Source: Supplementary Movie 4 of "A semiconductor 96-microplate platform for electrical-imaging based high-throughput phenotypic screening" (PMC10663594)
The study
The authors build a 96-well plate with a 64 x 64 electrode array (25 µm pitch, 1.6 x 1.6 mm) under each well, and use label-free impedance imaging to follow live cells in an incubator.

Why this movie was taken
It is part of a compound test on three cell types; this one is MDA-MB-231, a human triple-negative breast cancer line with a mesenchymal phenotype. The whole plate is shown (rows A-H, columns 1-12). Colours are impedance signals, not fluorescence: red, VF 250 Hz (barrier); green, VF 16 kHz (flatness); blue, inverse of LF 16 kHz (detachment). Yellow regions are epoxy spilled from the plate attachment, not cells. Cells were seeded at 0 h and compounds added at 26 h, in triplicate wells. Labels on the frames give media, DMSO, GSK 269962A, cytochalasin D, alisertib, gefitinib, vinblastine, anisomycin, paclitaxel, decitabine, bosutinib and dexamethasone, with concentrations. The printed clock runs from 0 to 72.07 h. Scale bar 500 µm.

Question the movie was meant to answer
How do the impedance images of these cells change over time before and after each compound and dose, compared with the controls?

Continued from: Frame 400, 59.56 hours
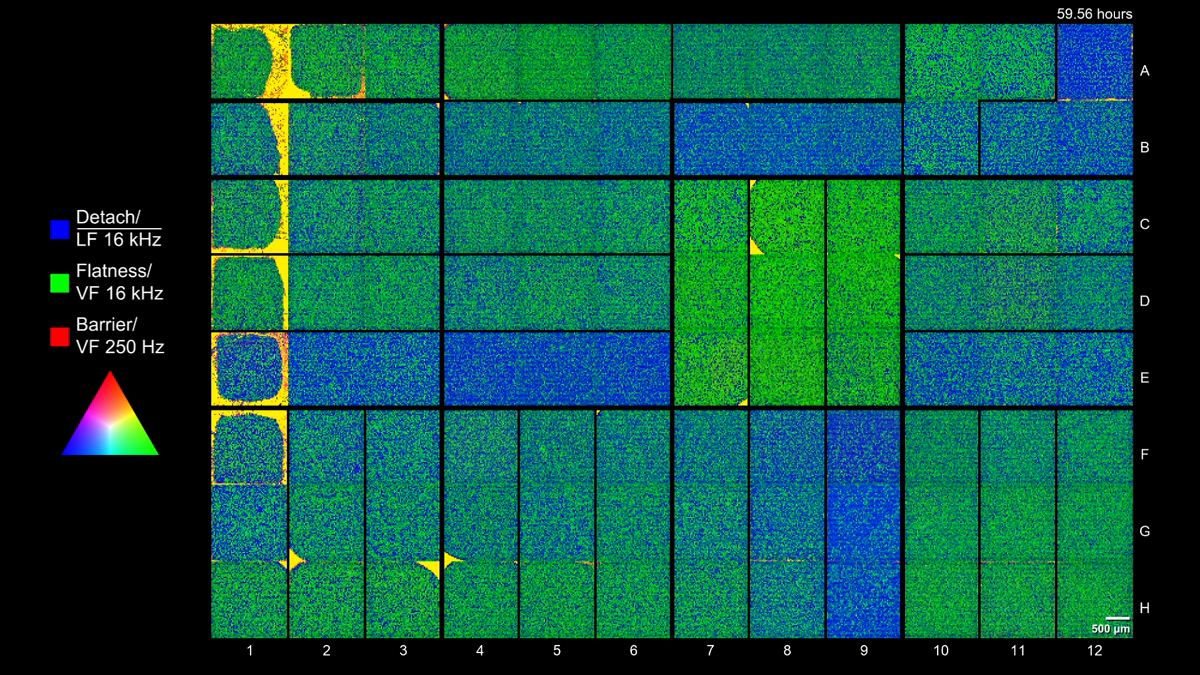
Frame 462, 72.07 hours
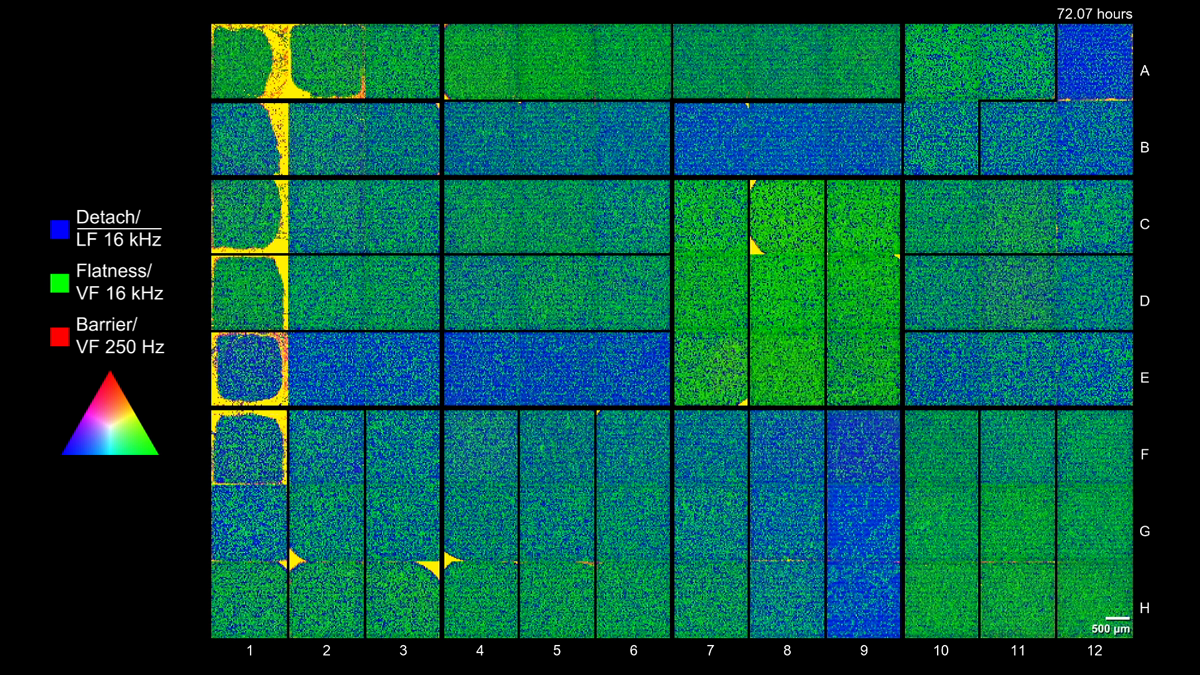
MDA-MB-231 cells mostly hold their treated states through 72 h, with only slow drift, so 46 h after dosing most responses look sustained. Vinblastine wells (C7-E9) remain the flattest and have stopped gaining.

Paclitaxel wells (F1-H3) keep a coarse mosaic without that flattening. Both drugs arrest mitosis, so the contrast argues against mitotic block alone. GEF-H1 release does not separate them simply either: in other work taxanes as well as depolymerising drugs release it and drive RhoA-dependent contraction, including contraction of this line by paclitaxel (PMC13751295, PMC13559774). What differs here may be loss of the microtubules themselves, and so of cell polarity, or how strong and lasting RhoA activity is; these frames measure neither.

Alisertib at 10 µM and top-dose gefitinib and bosutinib remain depleted, with a few coarser flatness spots in E4-E6 that suggest surviving cells. Anisomycin at 1 µM (E10-E12) recovers only slightly, consistent with continued loss of translation. Decitabine (F4-H6) shows no clear dose grading, plausible because it needs DNA replication to act.

DMSO ends only slightly above its pre-dose coverage, so footprint reports shape better than proliferation here. Barrier stays low in cell areas, consistent with weak mesenchymal junctions.

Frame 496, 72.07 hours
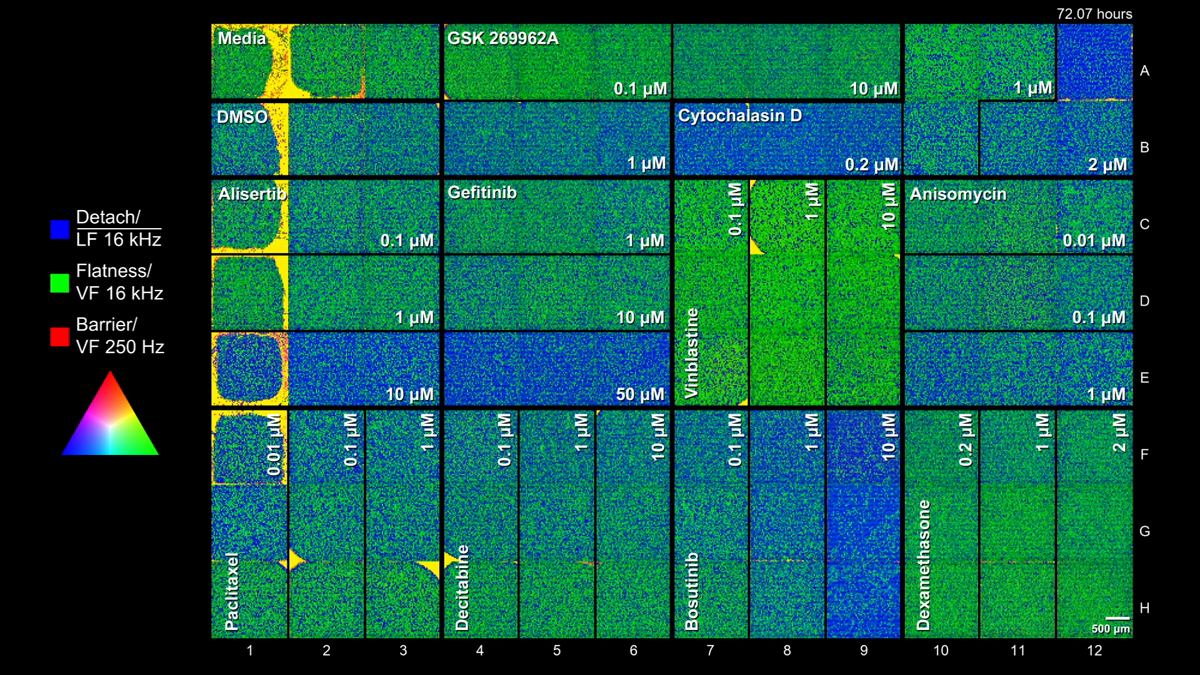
MDA-MB-231 cells show no new response: the clock stays at 72.07 h and the impedance pattern holds, while the labels return and let doses be compared.

Vinblastine cells are strongly flat from 0.1 to 10 µM, so their microtubule response is probably near saturation at the lowest dose. Dexamethasone also varies little from 0.2 to 2 µM. In other work 10 nM already blocks migration of this line completely, through the glucocorticoid receptor (PMC5338339), so saturation is expected.

Gefitinib depletes footprint only at 50 µM, far above typical EGFR-blocking doses, which strengthens off-target toxicity. Alisertib depletes only at 10 µM, and from the first hour, so Aurora A is an unlikely cause. Anisomycin and bosutinib are dose-graded: anisomycin ends slightly above its pre-dose level at 0.01 µM, a little below at 0.1 µM and well below at 1 µM.

GSK 269962A at 1 and 10 µM ends near its pre-dose level, whereas 0.1 µM rises like the media wells, so little lasting ROCK effect remains. Cytochalasin D at 0.2 µM ends well below its own baseline while 1 µM has recovered, including B10 in the same row, so density or row alone does not explain that reversal.

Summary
MDA-MB-231 cells obstruct current when they adhere, so their impedance reports how they attach and spread. After seeding, cells made measurable contact by about 1 h, spread quickly to about 2.3 h, then more slowly, with lagging wells catching up, to a plateau near 6.8 h, probably through integrin adhesion and actin-driven protrusion. By 19 h they had closed or narrowed most small cell-free islands, their margins advancing about 6-7 µm/h, evidence of migration, perhaps with some division. Barrier stayed low, as expected of weakly joined mesenchymal cells, except for a brief plate-wide rise at dosing that is best read as handling.

Responses to compounds fell on three timescales. Within about an hour, cytochalasin D cells lost their footprint, vinblastine cells retracted, 10 µM GSK 269962A, 10 µM bosutinib and 10 µM alisertib cells fell, and anisomycin cells at 0.1-1 µM flattened. Over hours, vinblastine cells reversed into strong flattening (27-32 h), dexamethasone cells flattened, 1 µM anisomycin cells lost their gain and sank below baseline, and 1 µM cytochalasin D cells began respreading. Over a day or more, 50 µM gefitinib cells lost footprint, the 10 µM bosutinib loss deepened, 10 µM GSK 269962A cells recovered, and alisertib cells stayed depleted.

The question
The movie answers this partly. Before dosing, cells attached, spread and became a motile population still slowly gaining coverage (3.76 and 25.53 h). Afterwards, cytochalasin D caused fast loss, smaller at 0.2 µM and alike at 1 and 2 µM (26.79 h). By 72.07 h the cells differed clearly from DMSO with vinblastine (flat at every dose), dexamethasone (flatter at every dose), 0.2 µM cytochalasin D, 1 µM anisomycin, and top-dose gefitinib, bosutinib and alisertib (depleted). Paclitaxel and decitabine gave no clear dose grading, and GSK 269962A a loss at 10 µM that was largely transient. Uneven seeding, especially poorer row B with its DMSO wells, a rise in media wells and handling shifts at 26.04 h limit weak effects. Impedance alone cannot separate death, rounding and reduced adhesion, and the mechanisms are inferred.

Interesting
1. Vinblastine cells retracted, then flattened for about 40 h, whereas paclitaxel cells did not flatten this way. I am confident of the contrast, less of the mechanism. Mitotic arrest alone should not separate the drugs, and nor does GEF-H1 release, since taxanes also release it (PMC13751295, PMC13559774). Loss of microtubule-based polarity, or stronger and longer RhoA activity, remains possible. GEF-H1 knockdown, RhoA sensors and paxillin imaging with both drugs, and nocodazole washout, would test it.

2. Anisomycin cells at 1 µM flattened within an hour, lost the gain by about 30 h and ended depleted, with a dose-graded finish. Stress-kinase signalling could drive the first phase and loss of short-lived adhesion proteins the second. I am fairly confident of the two phases and unsure of the cause. Comparing cycloheximide, and adding p38 or JNK inhibitors, would test it.

3. Cytochalasin D cells at 1 µM respread to their pre-dose level and B11-B12 at 2 µM recovered partly, yet 0.2 µM cells never did, nor did A12 at 2 µM. I am confident of this order; B10 recovered beside the 0.2 µM wells, so row alone does not explain it. Drug depletion should free the lowest dose first. Strong disruption might instead trigger compensatory actin expression, or dispensing may have varied. Re-dosing, drug assays and phalloidin staining at matched density would help.

